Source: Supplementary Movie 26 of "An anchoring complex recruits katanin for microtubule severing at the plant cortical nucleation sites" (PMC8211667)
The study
The authors use live confocal imaging and mutants of Arabidopsis thaliana to ask what two conserved proteins, Msd1 and Wdr8, do at microtubules in plant cells, which lack centrosomes, and how they relate to the microtubule-severing enzyme katanin.

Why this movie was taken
It belongs to the part on cell division. It shows epidermal cells of the primary root of a young wdr8 mutant seedling (3 days old in the figure legend); the wild-type counterpart appears to be Movie 25. The genotype is inferred from the movie order in the text. The single grey channel is GFP-KTN1, the katanin p60 catalytic subunit tagged with GFP; brighter means more GFP-KTN1. Microtubules are not shown separately. Each frame is probably an average of three z-slices, as in the matching figure. Frames are 30 s apart; the clock (minutes:seconds) runs from 00:00 to 30:30, and zero is the beginning of nuclear envelope breakdown. The scale bar is probably 5 µm, as in the figure.

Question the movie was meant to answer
Where is GFP-KTN1 in a wdr8 root cell as it divides, and does its distribution change over time?

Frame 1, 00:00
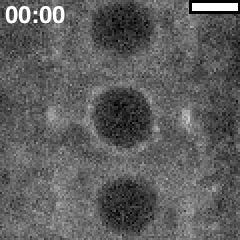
Dividing root epidermal cells build their microtubule arrays without centrosomes. In plants generally, microtubules nucleate at dispersed gamma-tubulin complexes, often on existing microtubules. Katanin, whose p60 catalytic subunit is KTN1, severs microtubules and can free daughters from these sites. Before mitosis, a cortical preprophase band marks the future division plane while microtubules gather around the nucleus into a prospindle; the spindle and then the phragmoplast, which builds the cell plate, follow. In interphase cells, the Msd1–Wdr8 complex stabilises cortical nucleation sites and is required to bring katanin there, though not to microtubule crossovers [PMC10095862]. Following GFP-KTN1 in a wdr8 mutant therefore asks whether mitotic arrays also depend on this route.

The central cell is at the end of prophase. Its nucleus still excludes GFP-KTN1 sharply, so the envelope remains largely a barrier, although the clock marks the start of its breakdown. GFP-KTN1 is concentrated in a thin, uneven shell around this nucleus, probably on prospindle microtubules. Two cortical patches on opposite sides, level with mid-nucleus, are probably the preprophase band cut in cross-section. The nuclei above and below in the file exclude GFP-KTN1 too but lack a clear shell, consistent with interphase. The companion wild-type cell shows the same shell and cortical patches at this stage, so katanin appears to reach prophase arrays without Wdr8; amounts in two single cells cannot be compared.

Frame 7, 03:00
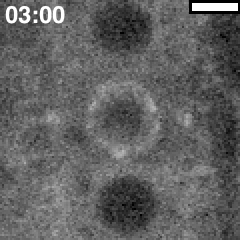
The nuclear envelope of the central cell stops acting as a barrier to katanin. Its nucleus excludes GFP-KTN1 until about 02:00, becomes slightly less dark at 02:30, and by 03:00 has admitted GFP-KTN1 from the periphery, leaving only a smaller, hazy dark core. Both neighbouring nuclei stay dark, so this is a change in the dividing cell, not in imaging. The tagged subunit is large, roughly 85 kDa, and may enter as part of bigger complexes, so smaller openings before 02:00 could have gone unseen.

The perinuclear shell becomes more angular, then broader and patchier, with an accumulation at its lower end. That site lies along the axis perpendicular to the presumed preprophase band, so it may be a forming spindle pole; microtubules probably begin to invade the nuclear space, though soluble KTN1 could also account for the filling. The cortical patches persist but are weaker at 03:00, consistent with the band starting to disassemble.

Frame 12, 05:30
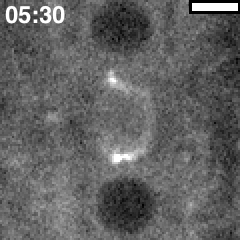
The dividing cell gathers katanin at two opposite ends of the former nucleus, probably the poles of an early spindle assembling without centrosomes. The lower accumulation seen at 03:00 sharpens into a bright focus by 04:00, supporting its reading as a pole. A discrete upper focus follows at 04:30 and brightens by 05:00. By 05:30 GFP-KTN1 forms a short bar at the lower end, and an arc along one side still links the two ends while the opposite side has faded. The uneven arc may reflect reorganising microtubules or a tilted spindle partly leaving the focal plane.

GFP-KTN1 keeps filling the nuclear space, erasing the dark core by about 05:00, while both neighbouring nuclei still exclude it. The cortical patches are largely gone, with a faint trace on one side, consistent with preprophase band loss.

Polar enrichment thus does not strictly require Wdr8. Katanin may bind factors near clustered minus ends, or simply follow denser microtubules; without a microtubule channel these cannot be separated.

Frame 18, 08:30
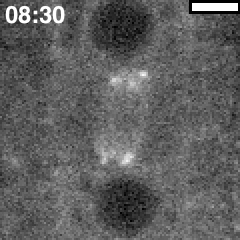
The dividing cell converts its early spindle into a broad, barrel-shaped one, with katanin concentrated at both flat poles. The side arc fades at 06:00 and is gone by 06:30, so it was probably a remnant of the perinuclear shell. Over the same minute the upper focus spreads into a row of spots about as wide as the spindle; the lower bar resolves into two main spots, clearly separate by 07:30. In plants generally, minus ends gather in several clusters rather than at a single centrosome, which could explain these spots.

GFP-KTN1 is much weaker along the spindle body, probably on its fibres. The body narrows but the poles stay about 8–9 µm apart, consistent with a spindle approaching or in metaphase; chromosomes are unlabelled, and nothing clearly shows anaphase. Polar katanin therefore persists without Wdr8. At 08:30 the lower spots lose peak brightness while their summed signal does not fall, so katanin has spread over more of that pole rather than left it; the upper pole does not dim.

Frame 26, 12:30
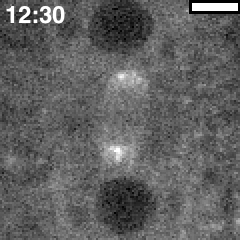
The cell holds a bipolar spindle, most likely in metaphase, while katanin at its poles keeps rearranging. The pole-to-pole distance fluctuates around 8–9 µm, perhaps shortening slightly, and GFP-KTN1 remains weak along the body with no midzone accumulation, so nothing yet indicates anaphase elongation or a phragmoplast. The lower spots stay somewhat below their earlier peak until about 10:30 and brighten again at 11:00, when the signal concentrates on fewer of them.

Polar spots change number and position between frames, suggesting that katanin-bearing microtubule clusters shift, or that katanin exchanges among them. The lower pole has three spots at 10:00, but one side dominates from 11:00, and by 12:30 GFP-KTN1 forms one compact focus with a faint halo. The upper pole stays broad, becoming dome-shaped at 12:30. Minus-end clusters may be coalescing below: the kinesin-14A motors ATK1 and ATK5 draw Arabidopsis spindle microtubules toward the poles [PMC9380777]. Slight tilt could also explain the asymmetry. Polar katanin thus persists for minutes without Wdr8, but its severing activity is not shown.

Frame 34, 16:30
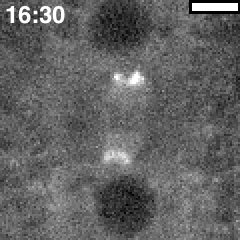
The spindle remains bipolar without lasting elongation, most likely still in metaphase, while katanin is redistributed repeatedly within both poles. The poles stay about 8–9 µm apart and GFP-KTN1 does not gather at the midzone, so anaphase is not evident some ten minutes after the barrel formed. This is not yet a clear delay: katanin entered the nuclear space about 13.5 minutes ago, and in the companion wild-type cell the next step, katanin spreading along the half-spindles, came about 14 minutes after entry.

At the upper pole, katanin gathers from the dome into a compact patch by 14:00–15:00, then occupies several separate bright spots at 16:00 and two unequal clusters at 16:30. At the lower pole, it spreads at 13:00, narrows to one main focus at 15:00 and forms an arc by 16:30. The lower focusing noted at 12:30 was therefore transient, not progressive coalescence.

Minus-end clusters probably merge and separate under competing motor and crosslinking forces, although katanin exchange or clusters crossing the focal plane could look similar. Polar spots in the wild-type cell also change number and place within a minute, so this restlessness is probably normal rather than a result of losing Wdr8.

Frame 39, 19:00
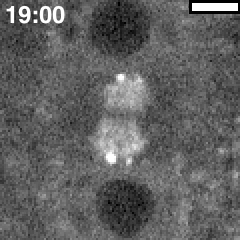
The dividing cell probably leaves metaphase and converts its spindle into an early phragmoplast precursor, as katanin spreads from the poles along both half-spindles. Each pole holds two main GFP-KTN1 spots at 17:00–17:30, with a faint haze beyond. By 18:00 GFP-KTN1 rises along the half-spindles, most clearly as two arms from the lower pole. By 19:00 it fills two broad lobes, split by a narrow, weaker zone at the equator. The upper polar signal shrinks mainly to one bright spot, while the lower spots persist.

This switch takes about 1–1.5 minutes, consistent with reduced mitotic kinase activity letting katanin bind microtubules more widely, although denser microtubules could also explain it. The gap probably marks the plus-end overlap, where katanin is sparse; unseparated chromosomes excluding GFP are an alternative. The poles move apart briefly, to a little over 9 µm at 17:30–18:00, but are back near 8.7 µm by 19:00, so there is no lasting spindle elongation and anaphase is inferred rather than seen. Katanin can thus redistribute without Wdr8.

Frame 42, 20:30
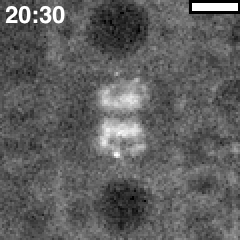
The dividing cell is probably in late anaphase to telophase and is building an early phragmoplast, as katanin shifts from the poles to the equator-facing side of each half. A weakly labelled pocket appears in the lower half at 19:30 and in both halves by 20:00. Each pocket is rimmed by GFP-KTN1 and lies near its pole, so these are probably separated chromosome masses excluding the protein. That makes unseparated chromosomes an unlikely cause of the equatorial gap, which persists and fits the plus-end overlap where the cell plate forms.

By 20:30 GFP-KTN1 forms two bright bands flanking this gap, while the polar spots fade, especially the upper ones. The spots stay about 8–9 µm apart, so the chromosomes probably moved poleward with little spindle elongation. Polar microtubules are probably disassembling as midzone arrays grow denser, with katanin following; direct recruitment to the midzone is also possible. Wdr8 is not strictly required for this relocation.

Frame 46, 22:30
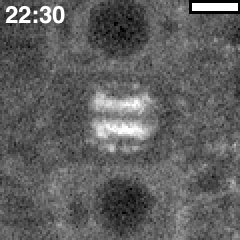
The dividing cell consolidates its phragmoplast into two compact, mirror-image halves and begins to widen it. GFP-KTN1 leaves the sides and distal rims of the chromosome pockets through 21:00–21:30, leaving two bright bars by 22:00. The weak equatorial zone between them persists. In wild-type phragmoplasts GFP-KTN1 is enriched at the distal, minus ends of the microtubules [PMC9891169], so this gap probably holds both the plus-end overlap, where vesicles would build the cell plate, and the katanin-poor inner stretches of each half. Widening is slight at first and clearest from 22:00 to 22:30, reaching about 6.5 µm, more on one side. Both bars remain continuous across their middles, so this looks like a disc-stage phragmoplast, not yet a hollow ring.

Dim polar remnants persist beyond the pockets but now lie about 7 µm apart, down from 8–9 µm, as the residual spindle probably shrinks behind the chromosomes. Katanin is thus lost from old polar arrays and accumulates on midzone ones without Wdr8. In other work, CORD4 and CORD5 confine katanin to the distal zone; without them it spreads over the whole phragmoplast [PMC10095862]. They could position it here, though they may not account for its arrival.

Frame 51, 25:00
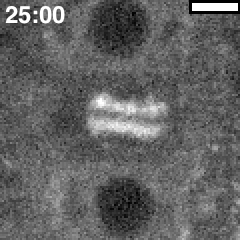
The dividing cell widens its phragmoplast toward the side walls and finishes clearing katanin from the old spindle poles. The paired GFP-KTN1 bars grow from about 6.5 to 8.5 µm, mostly toward one side, so the off-centre expansion first seen at 22:30 continues. Microtubules are probably being added at the leading edge, where newly arriving vesicles would extend the cell plate. The bars also tilt slightly and draw closer, from about 2.7 to 2.1 µm between centres. If katanin marks the distal ends, each phragmoplast half is getting shorter; katanin itself may trim it, since phragmoplast microtubules grow abnormally long when katanin is not confined distally [PMC10095862].

The upper polar remnants fade by about 23:00 and the lower ones by 24:30, consistent with final disassembly of residual spindle microtubules. The upper bar's ends flare away from the equator around a dark pocket, probably the reforming daughter nucleus.

Katanin still spans the middle of both halves, though unevenly, so a hollow ring is not established. Without Wdr8, katanin stays with the expanding phragmoplast, but its effect on microtubule turnover there is not shown.

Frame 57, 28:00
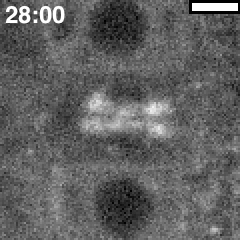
The dividing cell begins to change its phragmoplast from a disc into a ring, as katanin drains from the middle and stays concentrated at the expanding edges. The loss is gradual: the centres of both bars start to weaken by about 25:30–26:00, the bars become clumpy around 26:00–26:30, and by 28:00 their centres have lost roughly 40% of their GFP-KTN1, while the edges hold bright paired spots, strongest on one side. The width grows from about 8.5 to 10 µm, more slowly than before and now on both sides. Central microtubules are probably depolymerising where the cell plate is most mature, while new ones form at the edge. In tobacco and Arabidopsis, the NACK–MAP-kinase cascade promotes cytokinesis and acts through phosphorylation of MAP65 crosslinkers, which weakens their microtubule binding [PMC6421500].

In the middle, the halves converge to about 1.5 µm by 27:00 and the equatorial gap then blurs, whereas the edge pairs stay about 2 µm apart. This fits shortening of the older central microtubules, although weak residual signal could also blur the gap. Dark pockets sharpen on both sides, probably daughter nuclei excluding GFP-KTN1.

Without Wdr8, katanin therefore still follows the leading zone; whether its severing drives central clearance is not shown.

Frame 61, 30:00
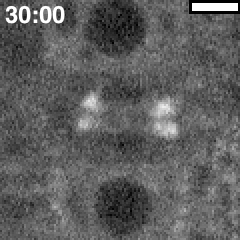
The dividing cell completes the disc-to-ring change in its phragmoplast: katanin leaves the middle and persists only at the expanding rim, which this optical section cuts as two pairs of spots. Clearing is uneven. By 29:00 a central GFP-KTN1 island stands apart from the edges, most clearly on the brighter side; it fades through 29:30 and is close to cytoplasmic level by 30:00. The edges stay bright, so general bleaching is not the cause.

The spot pairs move outward on both sides, by roughly 0.3–0.5 µm/min, while the overall width grows from about 10 to 11 µm. Once the rim spots are distinct, their inner and outer borders move at similar speeds and each stays about 2–2.5 µm wide. The interior thus empties in patches over about two minutes, rather than by a border sweeping outward, while at the rim microtubule loss behind and addition in front are probably near balance. Each pair keeps its equatorial gap, consistent with continuing plate assembly there.

The daughter nuclear pockets remain less dark than neighbouring nuclei, perhaps because they are still small and flat. Without Wdr8, katanin still becomes restricted to the leading edge; cell-plate attachment is not shown.

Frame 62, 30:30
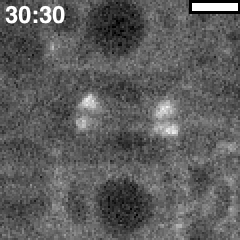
The dividing cell keeps its phragmoplast as a ring at the end of the movie, with katanin confined to the rim. Little changes in these 30 s: most of the GFP-KTN1 spots shift outward by about 0.2 µm, too small to judge alone but in line with the earlier rate. The middle stays near cytoplasmic level, so central clearance was lasting. Each pair keeps its equatorial gap, so the two microtubule halves probably still flank a growing plate edge. The rim signal has not dispersed, so cytokinesis is probably unfinished when recording stops.

In this wdr8 cell, then, GFP-KTN1 moved from the perinuclear shell and probable preprophase band to the spindle poles, then to the phragmoplast and finally its leading edge. The companion wild-type cell shows the same sequence, so katanin's mitotic targeting does not strictly require Wdr8. One cell of each genotype without a microtubule channel cannot show whether amount, timing or severing activity is fully normal.

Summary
Dividing root cells reorganise microtubules without centrosomes, and katanin can release and shorten those microtubules by severing. In this wdr8 cell, GFP-KTN1 surrounded the nucleus and marked a probable preprophase band at 00:00. From about 02:30, the nuclear envelope ceased to exclude it. Two poles formed by 04:30 and broadened into the ends of a barrel-shaped spindle by about 06:30. Katanin stayed polar until about 17:30, shifting among spots while the spindle kept roughly its length, probably in metaphase.

GFP-KTN1 then spread along both half-spindles by 19:00, leaving a weak equator, probably at anaphase onset. By 20:30 it flanked the division plane in two bands, and the polar signal faded by 24:30. These bands widened as a phragmoplast, probably supporting cell-plate growth. Their middle weakened from about 25:30, and by 30:00 katanin remained only at the rim, consistent with central microtubule disassembly and continued assembly outside. Cytokinesis was probably unfinished at 30:30.

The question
The movie clearly answers where GFP-KTN1 goes in this cell, and its distribution changes greatly. It lies around the nucleus and at two cortical sites (00:00), at the spindle poles (04:30–17:30, for example 08:30), across both half-spindles (19:00), along the phragmoplast (20:30–25:00) and finally at its rim (30:00–30:30). The presumed wild-type companion (Movie 25) goes through the same sequence. Assuming the genotypes are right, mitotic targeting does not strictly require Wdr8, unlike katanin recruitment to interphase cortical nucleation sites, which does require Msd1–Wdr8 [PMC10095862].

Timing is similar but not identical: from katanin entering the nucleus to spreading on the half-spindles takes about 15.5 minutes here and 14 in wild type, and from there to a cleared middle about 11.5 and 9 minutes. One cell each cannot show whether that difference is real. Localisation does not show severing, and without labelled microtubules recruitment cannot be separated from microtubule density.

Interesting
First, polar katanin is conspicuous in this mutant. Relative to each cell's own phragmoplast it looks brighter than in the wild-type movie, whereas other work calls spindle GFP-KTN1 minimal [PMC9891169]. Focus, expression and display range could explain this, so I trust only that it is not lost. The spots' merging and splitting also occurs in wild type. Ratio imaging with microtubule and gamma-tubulin markers in many cells would test both.

Second, katanin spread onto the half-spindles within about 1–1.5 minutes (17:30–19:00) yet stayed sparse at the equator. Falling mitotic kinase activity may permit binding; later, CORD proteins may hold katanin at the distal ends. I am fairly confident of the switch, not of its mechanism. A chromosome marker, KTN1-to-microtubule ratios and phosphosite mutants would test this.

Third, the phragmoplast's interior emptied in patches within about two minutes (28:00–30:00), while the rim advanced as a band of nearly constant width. I am confident of the katanin pattern, less so for microtubules. Dual imaging with a cell-plate dye, and a severing-defective KTN1 in a ktn1 mutant, could show whether severing drives clearance.

